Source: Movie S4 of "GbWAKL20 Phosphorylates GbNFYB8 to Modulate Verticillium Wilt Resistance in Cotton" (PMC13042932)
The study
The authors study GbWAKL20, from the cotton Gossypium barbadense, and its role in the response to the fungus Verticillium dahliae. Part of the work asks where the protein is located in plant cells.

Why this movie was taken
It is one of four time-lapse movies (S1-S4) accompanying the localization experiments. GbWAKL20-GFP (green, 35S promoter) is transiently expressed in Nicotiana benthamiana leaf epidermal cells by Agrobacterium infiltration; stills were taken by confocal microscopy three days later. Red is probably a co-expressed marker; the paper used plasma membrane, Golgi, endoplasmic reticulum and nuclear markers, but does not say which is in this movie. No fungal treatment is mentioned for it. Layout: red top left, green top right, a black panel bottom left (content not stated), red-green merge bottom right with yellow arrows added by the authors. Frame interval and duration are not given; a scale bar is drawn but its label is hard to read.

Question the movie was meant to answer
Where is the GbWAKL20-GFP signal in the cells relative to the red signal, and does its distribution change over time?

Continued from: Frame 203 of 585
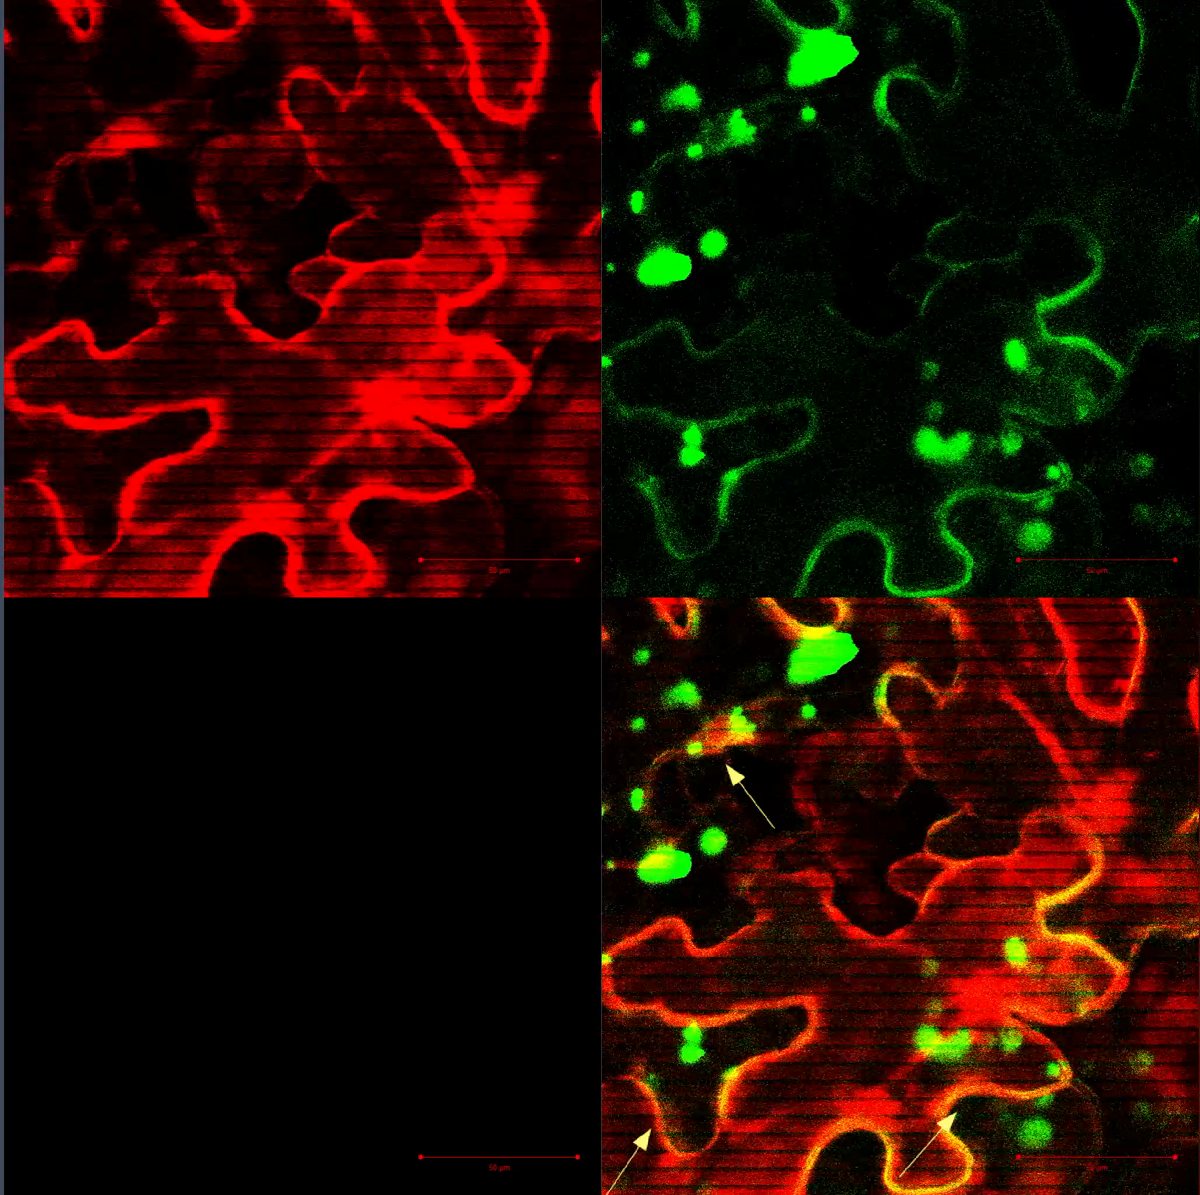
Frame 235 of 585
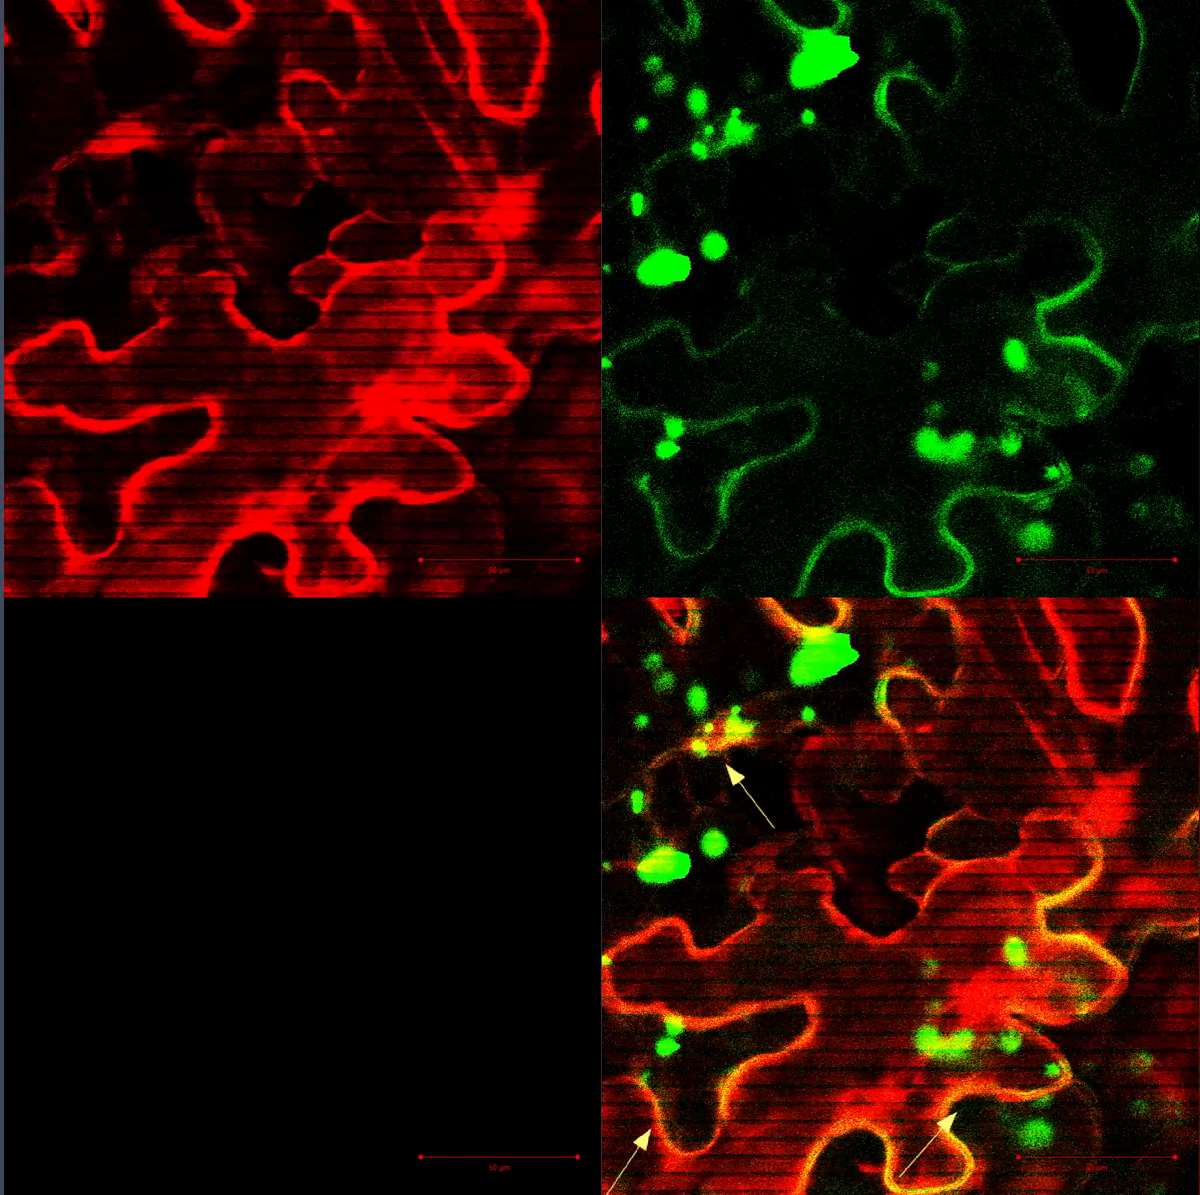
Streaming now carries the two receptor bodies in the wedge-shaped cell as a linked pair. They move side by side along the upper edge toward the narrow end, covering about 7 µm if the bar is 50 µm. Nearly all of this happens early in the interval; the pair then rests almost motionless. The small body that had stayed put since arriving is therefore mobile too. A shared cytoplasmic strand or tether probably carries both; they stay distinct, so contact has not led to fusion.

In the upper-left cell, the irregular GbWAKL20-GFP patch above the marker-rich cytoplasm gives way to a compact round body, with further small bodies nearby. This suggests a loose group dispersing, though some could be entering focus. Small bodies also gather around the cluster at that cytoplasm, which stays put.

ER-rich cytoplasm keeps remodelling: the upper-right band thins into fine strands, the diagonal strand in the large cell fades, and a marker-bearing strand appears inside a lower lobe without matching GFP. The largest bodies and outline pool remain steady, so this movement still shows no visible delivery to the membrane.

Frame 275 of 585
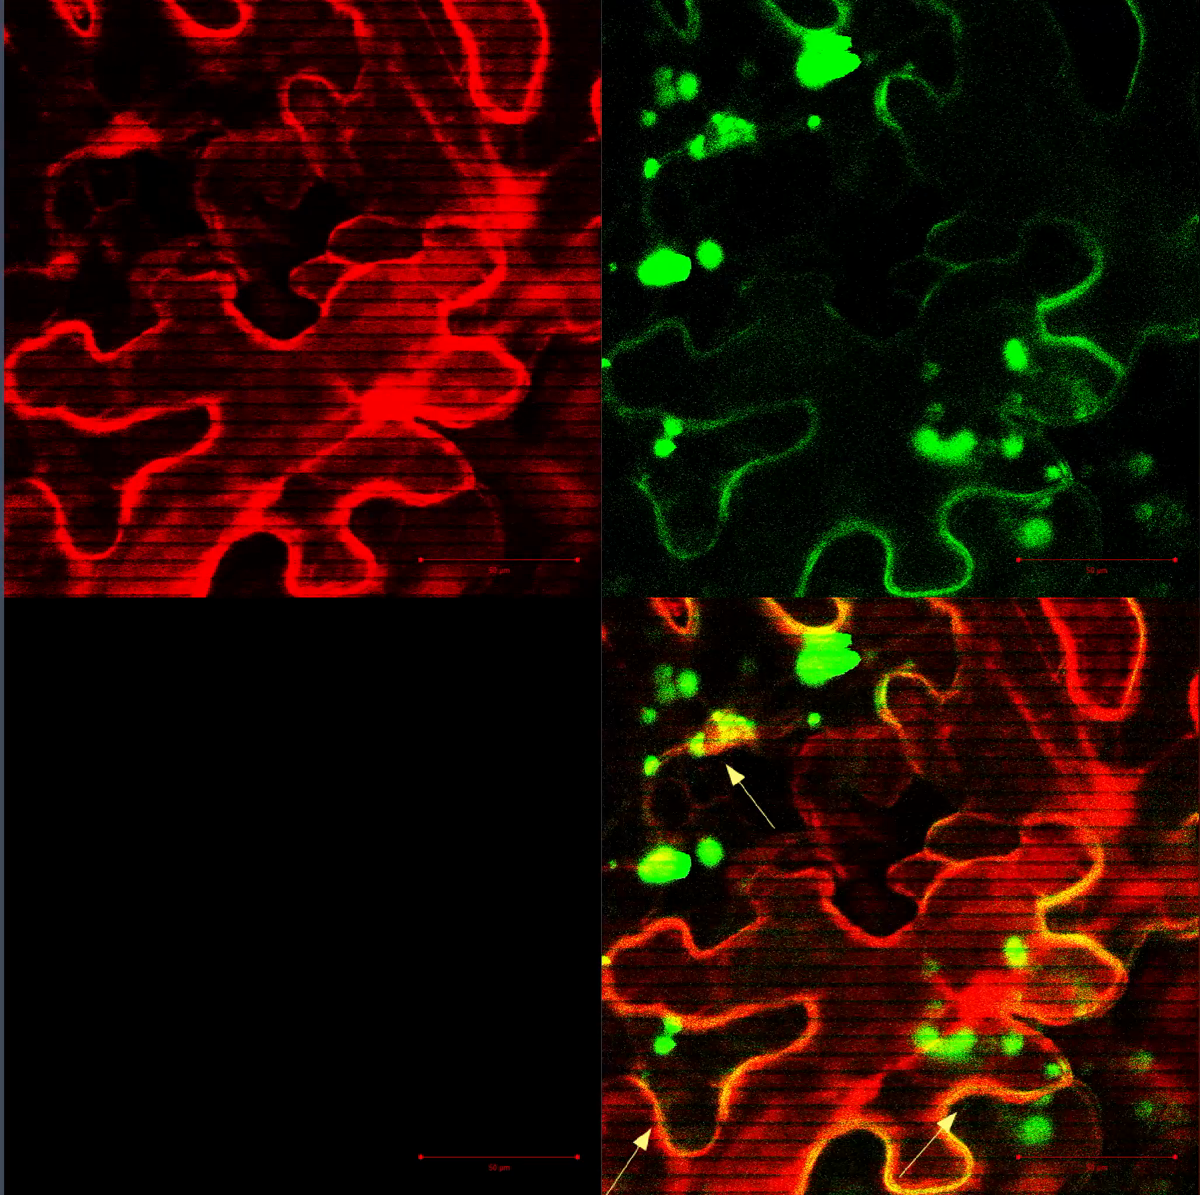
Cytoplasmic strands carry receptor bodies both toward and away from the marker-rich cytoplasm of the upper-left cell. An elongated GbWAKL20-GFP body barely moves at first, then travels along the curved marker-bearing strand toward this cytoplasm, about 12 µm in all if the bar is 50 µm, and slows again. This start-and-slow travel along a strand fits actin-guided transport better than diffusion. Over the same period, a body on the far side moves gradually away and ends beside a dimmer one.

The cluster within that cytoplasm packs from separate spots into a compact mass, still mottled and overlapping the marker. It is probably many gathered bodies; fusion is unproven.

The linked pair in the wedge-shaped cell has almost stopped, so its movement was also intermittent.

In the large cell, ER-rich cytoplasm draws in again from a broad haze to a distinct diagonal strand, without matching GFP. The largest bodies and outline pool remain steady.

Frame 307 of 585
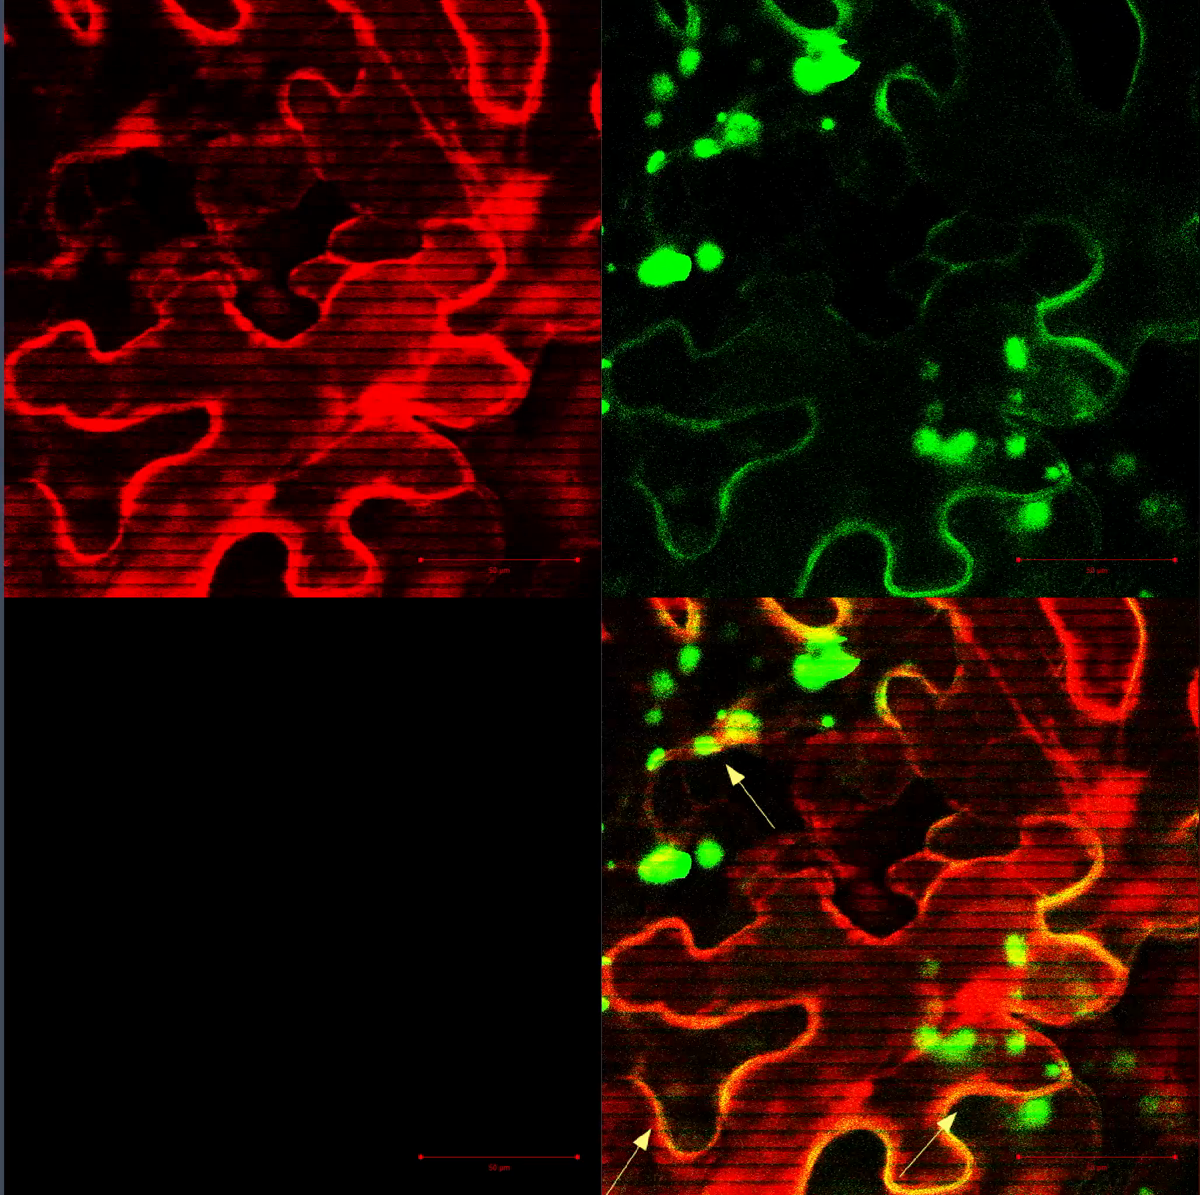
Streaming now carries the linked receptor pair almost out of view in the wedge-shaped cell. After its long rest, the pair runs about 19 µm along the upper edge early in the interval, if the bar is 50 µm, with its image smeared at first as if it moved during the scan. It then lodges at the edge of the field, where its GbWAKL20-GFP signal shrinks to a fragment. Organelles in leaf cells of this species alternate such runs and pauses along actin (PMC13680970), though neither myosin nor actin is shown here and the pair may be dragged passively. The outline behind it does not brighten, so the pair leaves no visible receptor at the membrane.

In the upper-left cell, the marker-rich cytoplasm and its receptor cluster creep in the same direction, by only about 2 µm. Their shared motion suggests that the cluster is held in this cytoplasm, probably among ER, without proving it is inside the ER. Above it, the brighter of two neighbouring bodies moves about 7 µm away from the dimmer one, so their contact was reversible.

In the upper right, ER-rich cytoplasm resolves into a long, thin strand without matching GFP. The largest bodies remain nearly anchored.

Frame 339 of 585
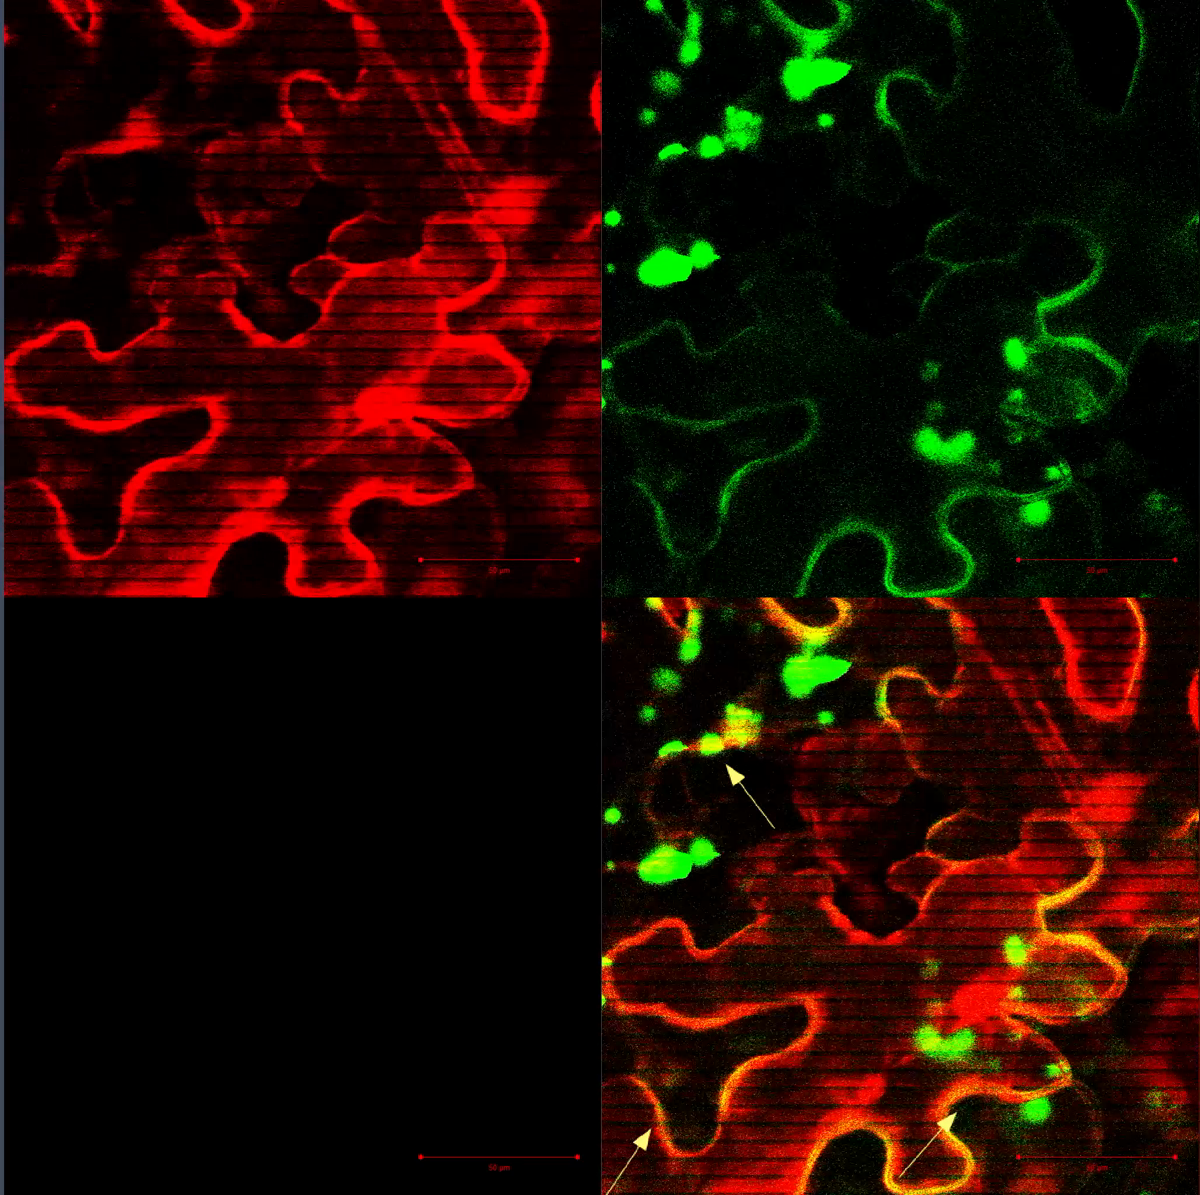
The largest receptor body draws back from the upper edge of the upper-left cell, where it had lain broadly against the outline. A gap opens between them, bridged by a neck of GbWAKL20-GFP, and a bright patch stays on the outline. The body shifts by about 3 µm, if the bar is 50 µm, and changes shape, so "anchored" was too strong; it is probably loosely held and deformable. The patch could be receptor left at the membrane or simply part of the body still in contact.

Streaming still pulls bodies toward the marker-rich cytoplasm of this cell. The one on its curved strand moves about 6 µm closer, mostly late in the interval, and becomes drawn out along the strand, as expected for cargo under directed pull. The cluster it approaches again shows separate spots, so the earlier packing was not fusion. Lower in this cell, a round body closes on its large neighbour until they touch.

Beside the central mass of the large cell, one body vanishes quickly, early in the interval, while a faint, tangled GFP pattern becomes clearer just above it. Departure from the focal plane is likelier than breakdown, and the pattern may be ER or cortical cytoplasm containing a little receptor. ER-rich cytoplasm in the upper-right strand separates into parallel strands without matching GFP. The outline pool remains steady elsewhere.

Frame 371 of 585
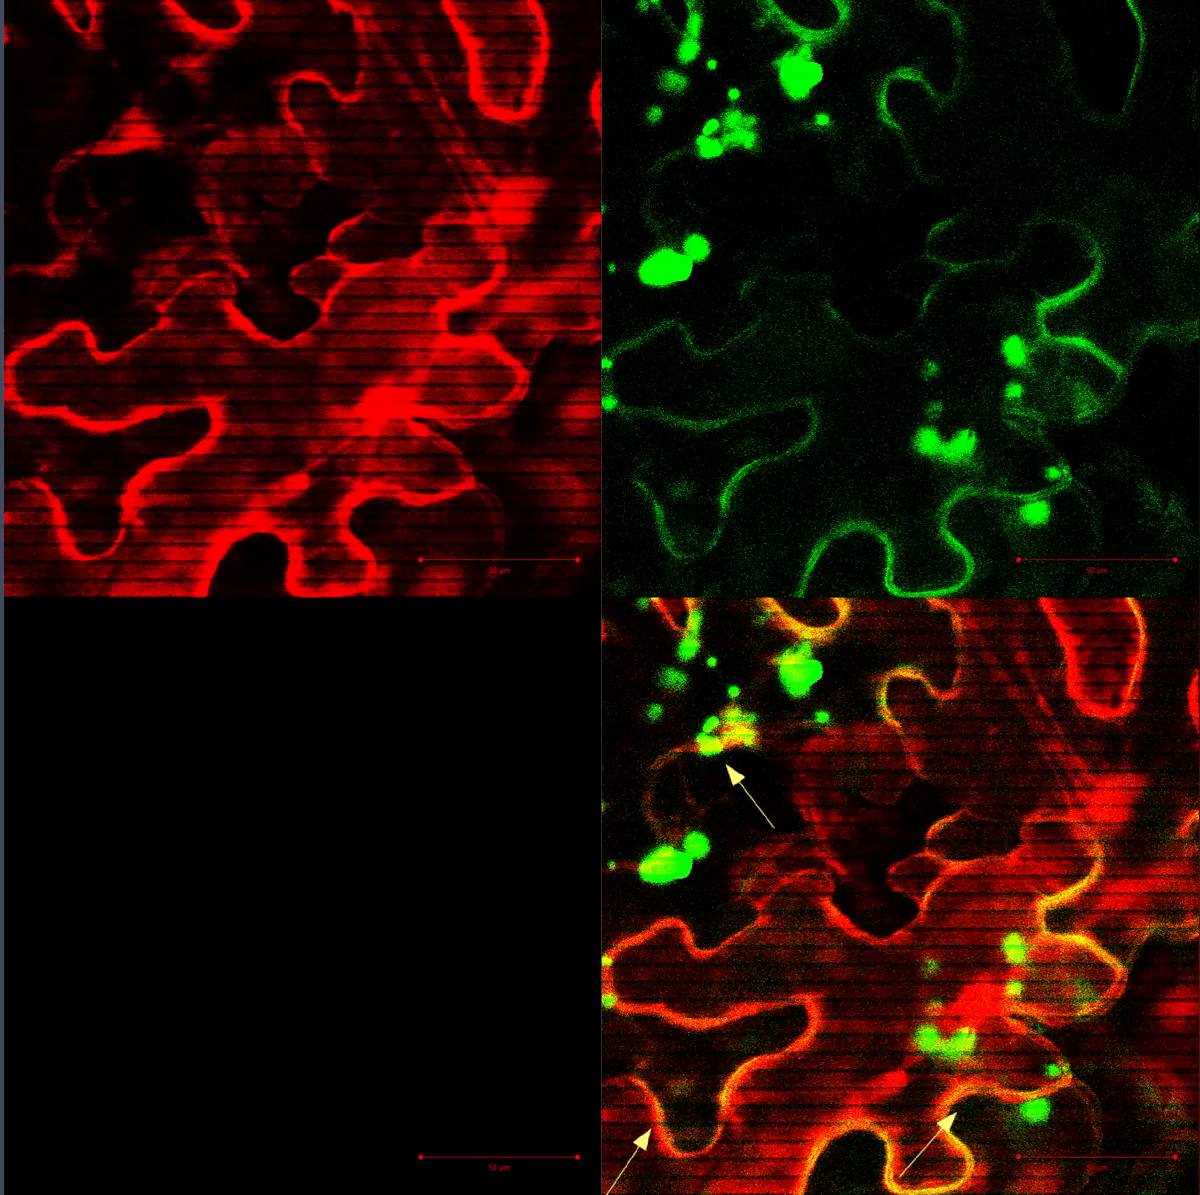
The marker-rich cytoplasm of the upper-left cell both takes in and gives up receptor bodies. The elongated GbWAKL20-GFP body finishes its trip along the curved strand, moving steadily about 10 µm, if the bar is 50 µm, until it lies against the cluster. It remains a separate lobe, so it has joined the group without proven fusion. Late in the interval, a bump on the cluster's far side gives way to two small bodies, and the outer one moves several micrometres farther away. They probably left along another strand, though entry into focus could contribute. The cluster thus looks like a gathering point with traffic both ways rather than an end point.

The largest body gradually rounds up from its pointed shape, supporting a deformable, loosely held compartment or aggregate. The bright patch that it left on the outline dims as this happens, so that patch was probably part of the body rather than receptor delivered to the membrane. Beside the large cell's central mass, a small GFP body becomes more distinct, fitting movement through focus. ER-rich strands in the upper right fade without matching GFP. The outline pool stays steady, so this sorting among bodies still brings no visible delivery to the membrane.

